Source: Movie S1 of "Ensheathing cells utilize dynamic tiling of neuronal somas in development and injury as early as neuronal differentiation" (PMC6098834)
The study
The authors use confocal time-lapse imaging of living, anaesthetised zebrafish embryos and larvae, with single-cell photoconversion and laser lesions, to study how glial progenitors and neurons of the dorsal root ganglion (DRG) relate to each other during development and after injury.

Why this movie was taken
It is part of the basic description of the young DRG, without injury. The animal is Tg(sox10:eos): sox10 regulatory sequences drive Eos, a protein that 405 nm light switches from green to red. One DRG cell, called the neuronal progenitor, was photoconverted. Left: unconverted Eos, greyscale. Right: merge of unconverted (green) and converted (red) Eos; overlap can look orange or yellow. Green arrowheads, some darker, mark projections of the unconverted cell that the authors follow. Other sox10:eos cells are also in view. It is an excerpt from a 24-h recording (48 to 72 hours post fertilization), one image every 5 min; the printed clock runs from 0 to 900 min. Playback is 10 frames per second. No scale bar is visible in the frames supplied.

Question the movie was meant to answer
How do the shape and position of the unconverted DRG cell change relative to the photoconverted cell over time, and when?

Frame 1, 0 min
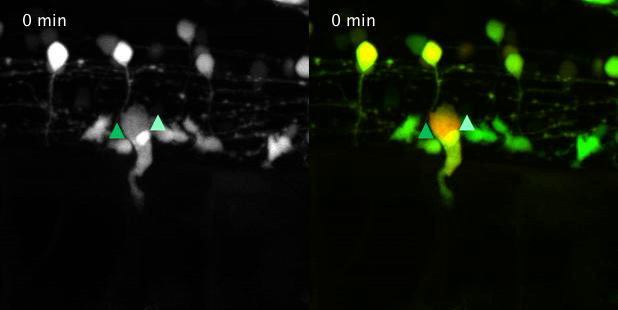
The young dorsal root ganglion (DRG) is a small cluster of neural crest-derived cells beside the spinal cord. Its neurons will carry touch and other body sensations centrally, and its glial progenitors will supply the satellite glia that ensheathe their cell bodies. In this Tg(sox10:eos) fish, converted Eos persists in the targeted neuronal progenitor, so its boundary can be told from its neighbour's. The recording asks whether, and when, the unconverted cell, probably a glial progenitor, reshapes itself around that partner.

At the start, about 48 hpf, the two cells touch but are arranged end to end. The rounded neuronal progenitor, rich in converted Eos, lies dorsally, while the elongated unconverted cell abuts its ventral pole and tapers into a ventral process, perhaps along the early spinal nerve path. The bright patch where they meet could be true contact or overlap in depth. No clear projection of the unconverted cell yet runs up either flank of the progenitor, where the arrowheads sit, so it is not visibly wrapped.

The dorsal round cells with thin processes are probably spinal neurons, and the irregular cells flanking the ganglion may be oligodendrocyte-lineage cells. Some distant somata also look yellow, so mixed signal alone does not identify a converted cell.

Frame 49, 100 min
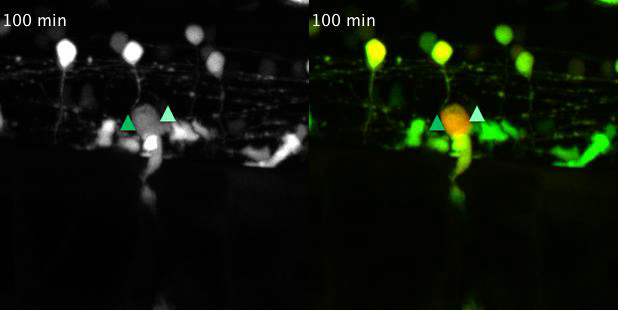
Over these 100 minutes the DRG pair keeps its end-to-end arrangement. The neuronal progenitor stays round and dorsal, and the unconverted cell still meets only its ventral pole, with no clear projection up either flank. Their contact zone changes shape slightly but does not advance dorsally, so any wrapping has yet to begin.

The unconverted cell remodels at its other end. Its ventral process thins to a narrow neck ending in a swelling, most clearly by 100 min. This could be a growth-cone-like tip or cytoplasm shifting along the process; a separate cell lying on the same path is also possible.

The neighbours are much more mobile. One cell beside the ganglion elongates, leaves along the ventral cord and reaches a neighbour by about 85 min, while others reshape in place. Such motility fits oligodendrocyte progenitors, which spread through the cord at this age, though sox10 alone cannot prove it. The DRG pair's stability against this traffic suggests the two cells are anchored, perhaps by adhesion to each other.

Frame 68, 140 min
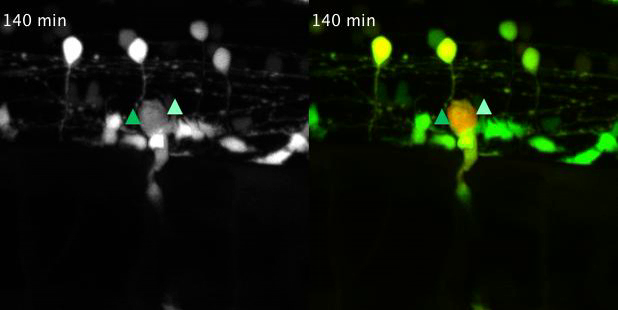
The DRG pair is still in its pre-wrapping state. The unconverted cell keeps its contact with the ventral pole of the neuronal progenitor and sends no distinguishable projection up either flank. Its ventral neck now looks more continuous with the swelling, which favours a process of this cell, but the swelling stays about the same distance from the progenitor. That argues against a steadily advancing growth cone; a paused tip, or a second cell further along the nerve path, remains possible.

The motile neighbour reverses course. Having joined the cell further along the ventral cord, it parts from it between about 110 and 120 min, moves back toward the ganglion, then stays put as a compact oval by 140 min. Oligodendrocyte progenitors elsewhere withdraw after touching one another, which helps space them, so contact repulsion is a plausible cause here. A thin process also appears beside the unconverted cell by 135–140 min, but its owner is unclear.

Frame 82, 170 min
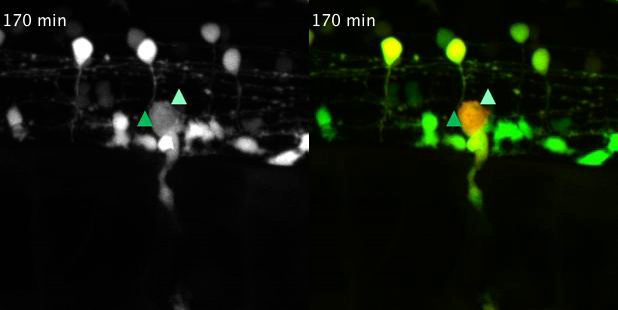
The DRG pair is still end to end, and the unconverted cell has not enclosed its partner. Its body keeps its grip on the ventral pole of the neuronal progenitor. By 165–170 min its signal may edge slightly up the lower flank on the paler arrowhead's side, but a dim neighbour overlaps there, so this is at most a candidate first projection. A small corner on the same flank of the progenitor carries converted Eos, so it probably belongs to the progenitor itself.

The ventral process stays continuous with its swelling, at nearly the same distance from the progenitor, which further weakens the idea of an advancing growth cone. The thin process beside the unconverted cell dwindles after about 150 min and is barely detectable by 170 min, consistent with a transient, exploratory extension, though it may have left focus.

Neighbouring cells adjust fine processes while their bodies hold place; the previously motile oval cell remains settled. The whole field shifts together, so that displacement is not migration.

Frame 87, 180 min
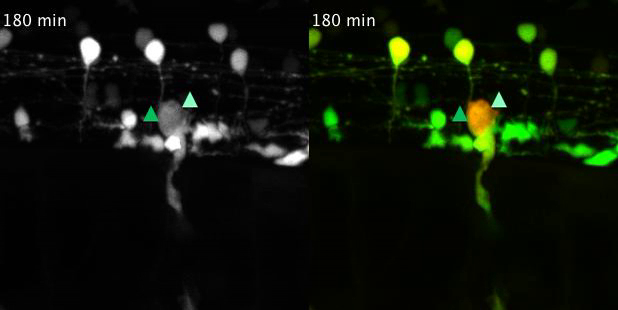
The unconverted cell may be starting to climb its partner, but it has not wrapped it. Its signal now tapers as a narrow wedge up the lower flank of the neuronal progenitor on the paler arrowhead's side, and persists there from 170 to 180 min. That strengthens the candidate projection, although the dim neighbour behind it still blurs the edge. The opposite flank, by the darker arrowhead, stays bare. The progenitor looks slightly narrower and taller, which could be mild deformation or rotation.

Ventrally, the swelling loses its bulb shape and stretches into a spindle reaching slightly further along the presumed nerve path. Cytoplasm spreading along a process would explain this, as would a second cell elongating there.

The compact oval neighbour is no longer settled: by 175 min it flattens, extends away from the ganglion and again meets the cell further along the ventral cord. If contact repelled it earlier, that effect was short-lived, as expected of a cell that repeatedly probes its surroundings.

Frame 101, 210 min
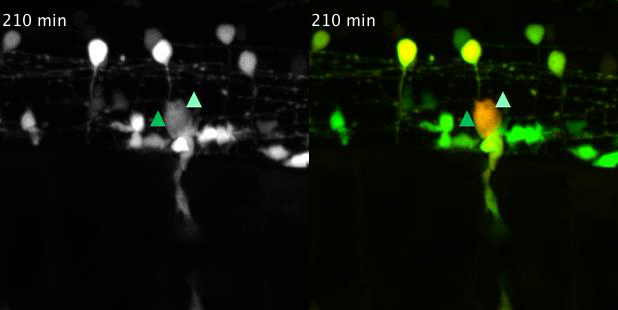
The unconverted cell stalls in its climb: it still sits beneath the neuronal progenitor and has not wrapped it. The wedge on the paler arrowhead's flank is hard to see around 185-195 min, then shows again as a short shoulder by 205-210 min, no higher than before. The earlier reading of a strengthening projection was therefore too confident; this may be an edge that extends and withdraws, or overlap with the neighbour. The darker arrowhead's flank remains bare.

The progenitor itself changes more. By 205-210 min it is taller and narrower, with an angular dorsal end, which could reflect early polarisation, outgrowth of a process or slight rotation.

Ventrally, the spindle keeps its position, with a more pointed, slightly ragged end, suggesting local membrane activity rather than advance.

Neighbouring cells keep probing. One raises a thin dorsal process near 195 min, loses it by 205 min, then shows a thicker lateral one at 210 min, as expected of an exploring oligodendrocyte-lineage cell.

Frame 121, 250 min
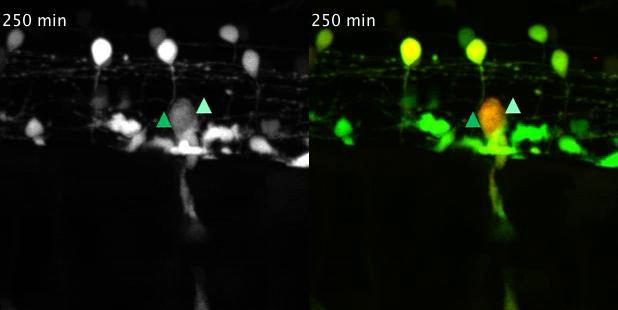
A separate cell, rather than the DRG pair, makes the most striking move. The bright patch at the pair's junction spreads sideways under the neuronal progenitor by 215-220 min, stays there to 235 min, then by 240 min extends across to the opposite side of the unconverted cell's stalk. The stalk holds its place throughout, so the patch I left open as possible contact is probably an overlapping motile cell, perhaps of the oligodendrocyte lineage, at the ventral cord edge.

When that cell lies to one side, the unconverted cell stands out as a narrow column reaching the progenitor's lower flank on the paler arrowhead's side. A short shoulder remains there from 230 to 250 min, renewing the case for a small projection, but it climbs little and the darker arrowhead's flank stays bare.

The progenitor's angular dorsal end rounds off by 230 min, so its corners were probably transient protrusions, not an emerging process. The converted tint along the ventral neck could be the progenitor's own axon, though overlap is possible.

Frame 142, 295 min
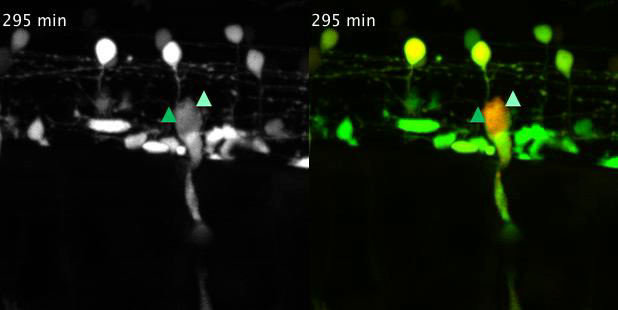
The unconverted cell is now clearly seen as a compact, elongated body capping the ventral pole of the neuronal progenitor, because the motile neighbour pulls off it between 250 and 265 min. That cell's departure, with the pair left intact, supports overlap rather than a DRG contact. It stays beside the ganglion, and from 280 min a small lobe at its near end persists, probably a short protrusion.

The border between the DRG cells is oblique: the unconverted cell reaches higher on the paler arrowhead's flank, with a faint edge perhaps continuing dorsally. This favours an asymmetric early extension, but the darker arrowhead's flank remains bare and there is no wrapping.

The unconverted cell's ventral end looks blunt, and converted Eos tints the narrow neck below it. I earlier favoured the spindle as this cell's own process; a separate nerve-associated cell along the progenitor's axon now seems at least as likely.

Meanwhile, one neighbour flattens into a smooth oval by 295 min, while two on the opposite side come into apparent contact from 280 min.

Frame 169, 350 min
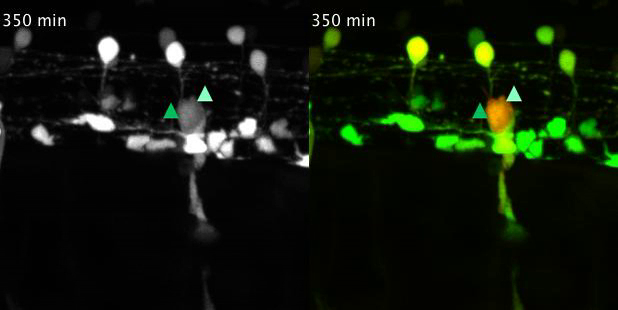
The DRG pair stays end to end while the motile neighbour returns. That cell's persistent lobe acts as a leading protrusion: its body draws up behind it by about 310 min, reaches the unconverted cell by 320 min, and lies compactly over it from 340 min. The junction's sudden brightness is therefore probably this cell overlapping in depth, not brighter Eos or wrapping. The visitor is already probing away again: from 335-340 min a fine thread runs out of the bright mass, past the neighbours, and lengthens by 350 min.

The unconverted cell's ventral end still shows below the overlap. A narrow edge persists along the progenitor's paler-arrowhead flank to a little above mid-height, compatible with a small extension, though the visitor obscures its base. The darker-arrowhead flank remains bare.

By 340-350 min a faint converted thread appears at the progenitor's dorsal end. It may be a first dorsal protrusion; in other zebrafish DRGs the pioneer neuron's dorsal filopodia turn into a growth cone at 48-56 hpf [PMC5397050].

Beside the ganglion, the smooth oval cell sends a process away from the DRG after 325 min, while the looped cells opposite resolve into rounder bodies from 320 min. Process withdrawal could explain this; division is not demonstrated.

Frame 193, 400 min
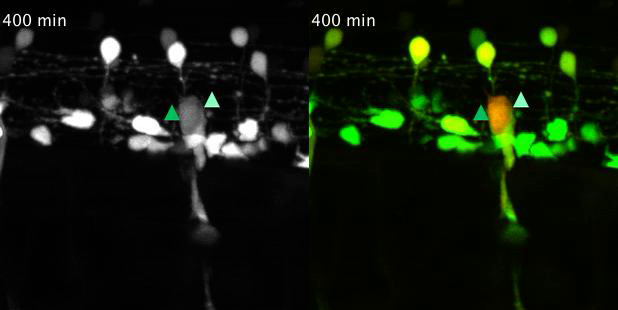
The unconverted cell now appears to extend along one side of its partner while keeping its body at the ventral pole. Once the motile neighbour leaves, from 375 min, a narrow band of its signal runs continuously from that body up the progenitor's paler-arrowhead flank to roughly mid-height, and it persists to 400 min. This is good evidence for a real projection, since the visitor no longer hides its base, although another neighbour still overlaps part of it. The darker-arrowhead flank stays bare, so contact is asymmetric, without wrapping.

The visitor leaves in two steps. The fine thread it had already put out lengthens to 355 min and thickens into a leading process by 360-365 min, then its body flows quickly along it by 375 min, leaving a tapered rear that shortens. This resembles the movement of oligodendrocyte progenitors and confirms that its brightness at the junction was overlap.

The progenitor elongates. Its fine dorsal threads persist to 390 min and dim at 400 min, so a central axon is possible but not yet shown. Converted Eos just below the unconverted cell at 375-390 min supports a peripheral axon there.

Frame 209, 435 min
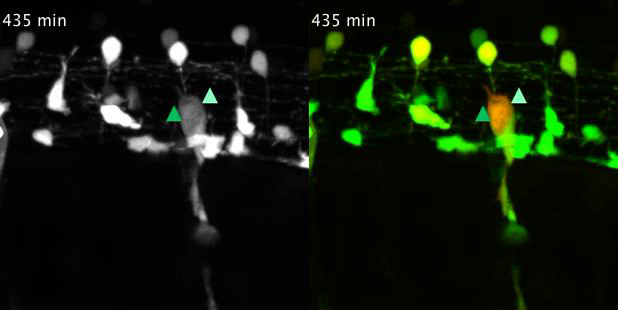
The unconverted cell is probing along its partner rather than advancing steadily. Its band along the neuronal progenitor's paler-arrowhead flank persists from 400 min and reaches into the upper half of the soma around 410-425 min, as a thin edge, then drops back toward mid-height by 435 min while its body stays ventral. The darker-arrowhead flank remains bare, so coverage is still one-sided. Neighbours again overlap the base, so brightness there cannot be read as growth.

The progenitor's dorsal thread is distinct again from 405 min and thickens by 425-435 min. It is probably the early central axon: in other zebrafish DRGs of this age the pioneer neuron sends a growth cone dorsally, entering the cord between 50 and 72 hpf [PMC5397050].

Around the pair, two flanking cells turn dorsally. Each sends a dorsal process by about 415 min; one body then moves up behind its process, while the other begins to rise, overlapping a cell beneath it by 435 min. A third, beside the ganglion, withdraws its near tip and moves away, mainly along the cord. Dorsal movement fits oligodendrocyte progenitors, which leave the ventral cord at this age [PMC8473979].

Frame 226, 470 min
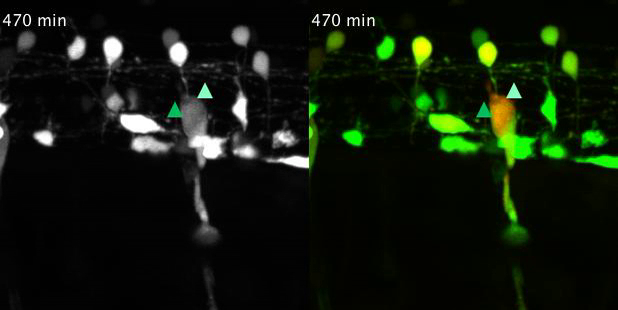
The unconverted cell gives ground on its partner. Its band along the neuronal progenitor's paler-arrowhead flank slips to about mid-height between 440 and 470 min, leaving only a thin edge above, while its body stays ventral; the darker-arrowhead flank is still bare. The projection is therefore not yet stabilised, though a small rotation of the pair could hide part of it. The progenitor keeps its dorsal process, thinner after 445 min but with a broader tip at 470 min, as expected of an exploring growth cone.

The neighbours move in steps. The cell migrating dorsally branches its leading tip by 445-450 min, then its body moves up behind it by 455 min and rounds up among the dorsal somata by 470 min. This fits exploration followed by actomyosin-driven translocation of the body, although motors are not visible here.

The cell beside the ganglion reverses direction: its body shifts toward the progenitor mainly between 455 and 460 min, trailing a thin process and uncovering a dimmer cell. Its earlier retreat was therefore not lasting dispersal. On the other side, the rising cell separates by 445 min from the cell it overlapped, which stays at the ventral cord.

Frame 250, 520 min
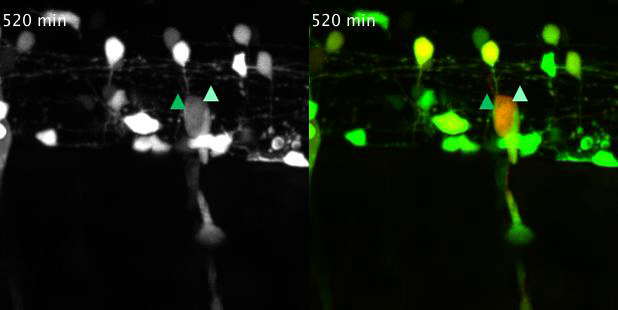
The unconverted cell appears to contact both sides of the neuronal progenitor. A thin unconverted edge appears on the darker-arrowhead flank at 475 min, brightens up to the shoulder by 485-490 min, and is still there at 520 min; the authors' darker arrowhead climbs from mid-flank to the shoulder over the same time. This is the best candidate so far for a second projection, though a dorsal spinal neuron's fine process runs close by and could add to it. On the first flank, the band stays at about half height to 490 min, then rises as a distinct column by 500 min to roughly two-thirds of the soma, its body still ventral. The progenitor's dorsal process swells at its tip at 480-490 min, like a growth cone.

Nearby, the cell that had rounded up among the dorsal somata reaches dorsally by 485 min and moves out along that path by 495 min. Another elongates behind a dorsal process, then its body jumps to the axon tract between 500 and 510 min, leaving a fading tail.

Along the ventral cord, an irregular cell blebs from 495 min and becomes rings and droplets by 510-520 min. Apoptotic fragmentation seems likely, though a phagocyte full of vacuoles could look similar.

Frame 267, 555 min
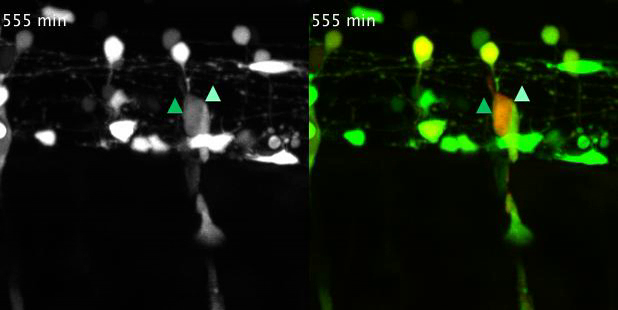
The unconverted cell keeps its first-side hold on the neuronal progenitor while its second-side contact weakens. The column on the paler-arrowhead flank persists throughout and by 545-555 min covers about two-thirds of the soma's height and follows its curve, while its body stays ventral. On the darker-arrowhead flank the thin unconverted edge is clear to about 530 min, then fades by 540-550 min as the authors' arrowhead drops back; a withdrawing projection or slight rotation would both fit. A separate fine line beside that flank was there earlier and is probably a dorsal spinal neuron's process. The progenitor's converted dorsal process looks thicker by 555 min, supporting a real, growing neurite.

The cell at the axon tract again leads with a process. It extends along the tract by 525 min, and its body flows into it by 540-545 min, becoming a spindle aligned with the axons, which probably guide it. Another neighbour becomes lobed at 545 min, then moves away from the ganglion.

Rings and droplets persist along the ventral cord but rearrange, and one large ring is lost from view. This still fits a dying cell; clearance by a phagocyte is possible but not shown.

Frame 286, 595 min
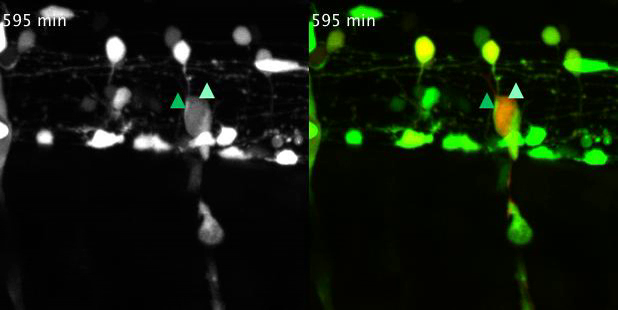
The unconverted cell again edges both flanks of the neuronal progenitor. Its column on the paler-arrowhead flank stays at about two-thirds of the soma's height, and a thin unconverted rim returns along the darker-arrowhead flank from 570-575 min and is bright at its shoulder at 590-595 min. Repeated loss and return is what an exploring projection would show, although overlap with a nearby neuronal process remains possible. The progenitor broadens after 565 min while its dorsal process thins to a thread by 595 min, suggesting continued remodelling.

Ventrally, a fine converted thread runs from the pair to the lower swelling, which rounds up with a dimmer, nucleus-like centre. This now favours a separate cell on the progenitor's peripheral axon, perhaps a Schwann-lineage cell.

Among the neighbours, one cell rounds, drops to the ventral cord by 565 min, flattens there and regrows branched processes by 595 min. Another comes into view by 560 min and advances along the ventral cord to the bright mass overlapping the pair's junction, touching it by 580 min. The mass then looks bilobed at 585 min and separates into two bodies by 590 min; since the lower one is the newcomer, this is an arrival, not a division. The ring-like debris shrinks and dims, consistent with clearance.

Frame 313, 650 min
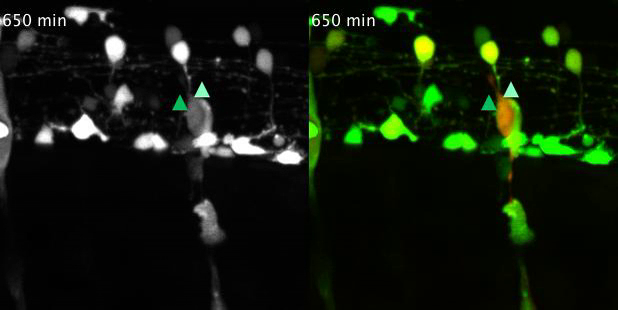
The unconverted cell extends further around the neuronal progenitor, and now from both sides. Its column on the paler-arrowhead flank stays continuous with the ventral body, reaches the dorsal shoulder by about 620 min and broadens, with its tip curving over the shoulder by 640-650 min. A thin unconverted rim also persists along much of the darker-arrowhead flank, with a small patch jutting from it from 630 min; it is far thinner than the column and could include a neighbour's process. The progenitor narrows as coverage grows, perhaps through rotation or shape change, and its converted dorsal process lengthens. Converted Eos beads along the ventral thread, as expected of a peripheral axon, while the probable Schwann-lineage cell there changes from a pear to a ragged column after 620 min.

A ventral-cord neighbour shows saltatory migration. Its process thickens locally from 605 min and reaches toward a compact cell, then branches by 640 min; the body moves into it by 645-650 min, leaving a short tail. On the other side of the DRG, the upper of the two bodies puts out forked processes by 640 min and shifts along the cord away from the pair by 650 min, while the lower one dims.

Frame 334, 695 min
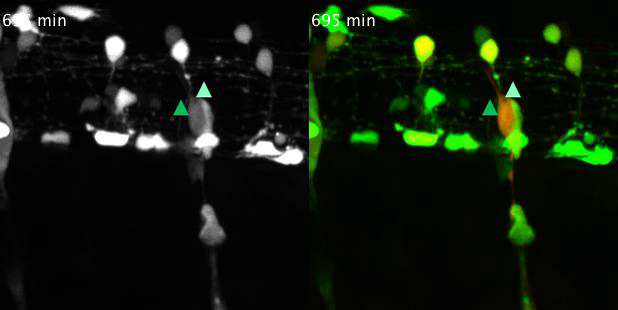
The unconverted cell consolidates one side of its contact and loses the other. Its column still runs from the ventral body to the dorsal shoulder of the neuronal progenitor, with little added coverage by 695 min. On the darker-arrowhead flank the thin rim and an unconverted patch jutting from it remain until about 680 min, brightest at 660-670 min, then are gone by 690 min. Their loss fits a probe that withdrew, or a neighbour's process leaving. By 695 min the progenitor's soma tapers more continuously into its converted dorsal process, as expected of a polarising sensory neuron. Below, the probable Schwann-lineage cell becomes pear-shaped again, with a narrow neck along the converted axon, so its ragged column was a passing shape.

The neighbours keep migrating in steps. The cell leaving the pair draws in its trailing lobe by 660 min and joins another along the ventral cord. On the opposite side, another extends a process along the ventral cord, thickens it by 680-685 min, then shifts its body into it by 690-695 min. Dorsally, a fine process appears at 680 min and a cell body follows, consistent with an arriving oligodendrocyte progenitor.

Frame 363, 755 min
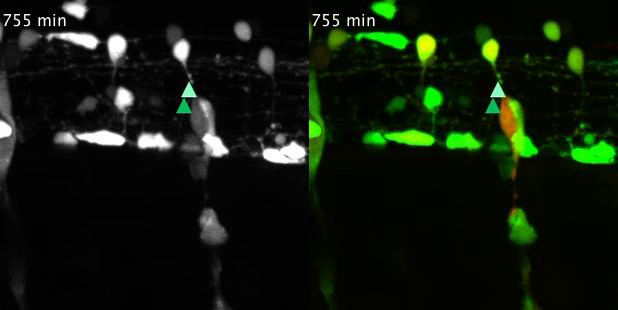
The unconverted cell now appears to be carrying its contact over the dorsal pole of the neuronal progenitor. Its column still climbs the first-covered flank and bends over the upper soma. From 715 min the authors' paler arrowhead moves across the dorsal end to sit beside the darker one, implying that they judge the followed tip to have crossed. I see only a faint dorsal rim there, and converted soma is exposed on the darker arrowhead's flank, so a closed wrap is not shown.

By 745-755 min the overlapping neighbour slides off the junction. The progenitor's lower end now tapers ventrally, and converted Eos runs from its soma past the junction into the ventral axon, as expected of a bipolar sensory neuron. The unconverted cell lies more alongside than end to end.

Dorsally, the arriving cell sends a thin process along the axon tract by 705-715 min, then its body fills that path by 725 min and stays a spindle. Along the ventral cord, another cell bridges to its neighbour at 735 min and lengthens toward it by 755 min, without yet repelling.

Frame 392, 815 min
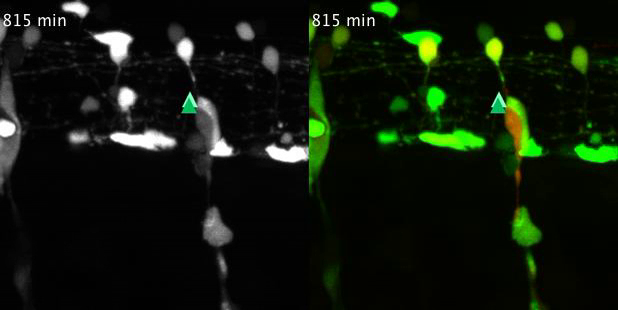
The two DRG cells begin to slide past each other. At 755-765 min converted Eos still reaches the dorsal tip; from 775-785 min the unconverted column hooks over it, and by 815 min it forms a continuous crescent from ventral body to dorsal pole. Much of this change comes from the neuronal progenitor: its dorsal edge drops by roughly a third to half of its starting soma length between 755 and 815 min, and its lower end pushes ventrally, while the unconverted cell's dorsal tip holds almost the same level. The crescent is therefore not simply a wrap growing shut. The authors' arrowheads gradually converge, suggesting that they see the followed projections meet; I cannot resolve a projection on the darker-arrowhead flank, where converted soma remains exposed. Adhesion between the cells probably keeps them together as they slide. A faint converted thread still leaves the dorsal pole, and the ventral one persists, consistent with a bipolar neuron.

The spindle on the axon tract jumps to a dorsal neuron between 765 and 775 min, gathers over its soma, then re-extends a process by 815 min. Along the ventral cord, one cell meets its neighbour by 775 min, trailing a tail, and remains beside it; contact causes no prompt repulsion here.

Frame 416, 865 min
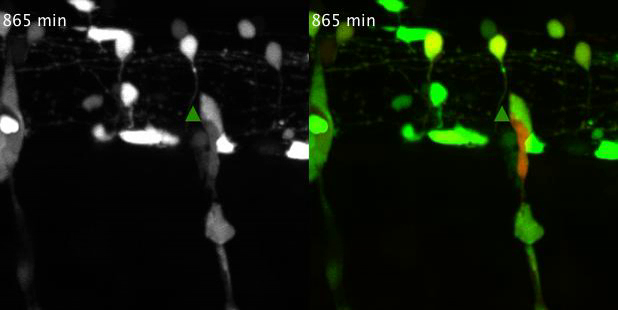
The two DRG cells continue to exchange positions. The unconverted cell's bulk gathers at the dorsal end, its crescent at 815 min filling out into a broad cap by 840-845 min. Meanwhile the neuronal progenitor's converted soma keeps sliding ventrally beneath it: the small swelling on its ventral process enlarges from 830 min and merges into a thick, two-lobed column by 855-865 min. This resembles a cell body flowing into its own process, probably driven by cytoskeletal forces as the partners slide along each other. Much of the converted soma still lies exposed below the cap. The authors' arrowheads become one from 825 min, consistent with their treating the projections as joined, but I cannot resolve that join.

The converted dorsal thread is lost by about 840 min, and the line still visible belongs to a dorsal spinal neuron, passing beside the cap. A central axon could have retracted as the soma left, or its converted Eos could have become too faint to see.

Along the ventral cord, a small cell briefly bridges to its neighbour at 830 min, then withdraws and rounds up. Dorsally, the cell over a neuron stretches along the axon tract.

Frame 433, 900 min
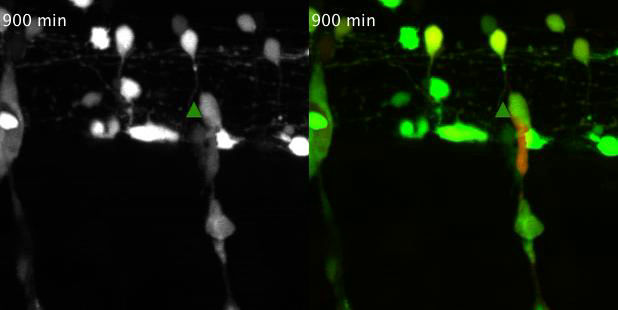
The two DRG cells settle into their exchanged order. The unconverted cell stays gathered as a compact oval at the dorsal end, and the neuronal progenitor's converted cytoplasm lies below it, its two lobes evening into a slim column by 895-900 min. That persistence supports real repositioning rather than a passing shape. Their border remains oblique and broad, so they keep contact, but the converted column is still largely exposed: over these 15 h the unconverted cell extends along and over its partner without a resolved closed wrap. Full satellite-glial ensheathment probably comes later.

The converted thread still runs ventrally, as expected of a peripheral axon. The probable Schwann-lineage cell on it draws cytoplasm from its lower process toward its soma, leaving a thinner thread.

The cell on the axon tract withdraws its long extension between 885 and 895 min and rounds up with a ruffled edge. Along the ventral cord, the small cell's bridge re-forms, then gives way to two lobes by 885-900 min, still joined at their base; a folded-back process or division are both possible.

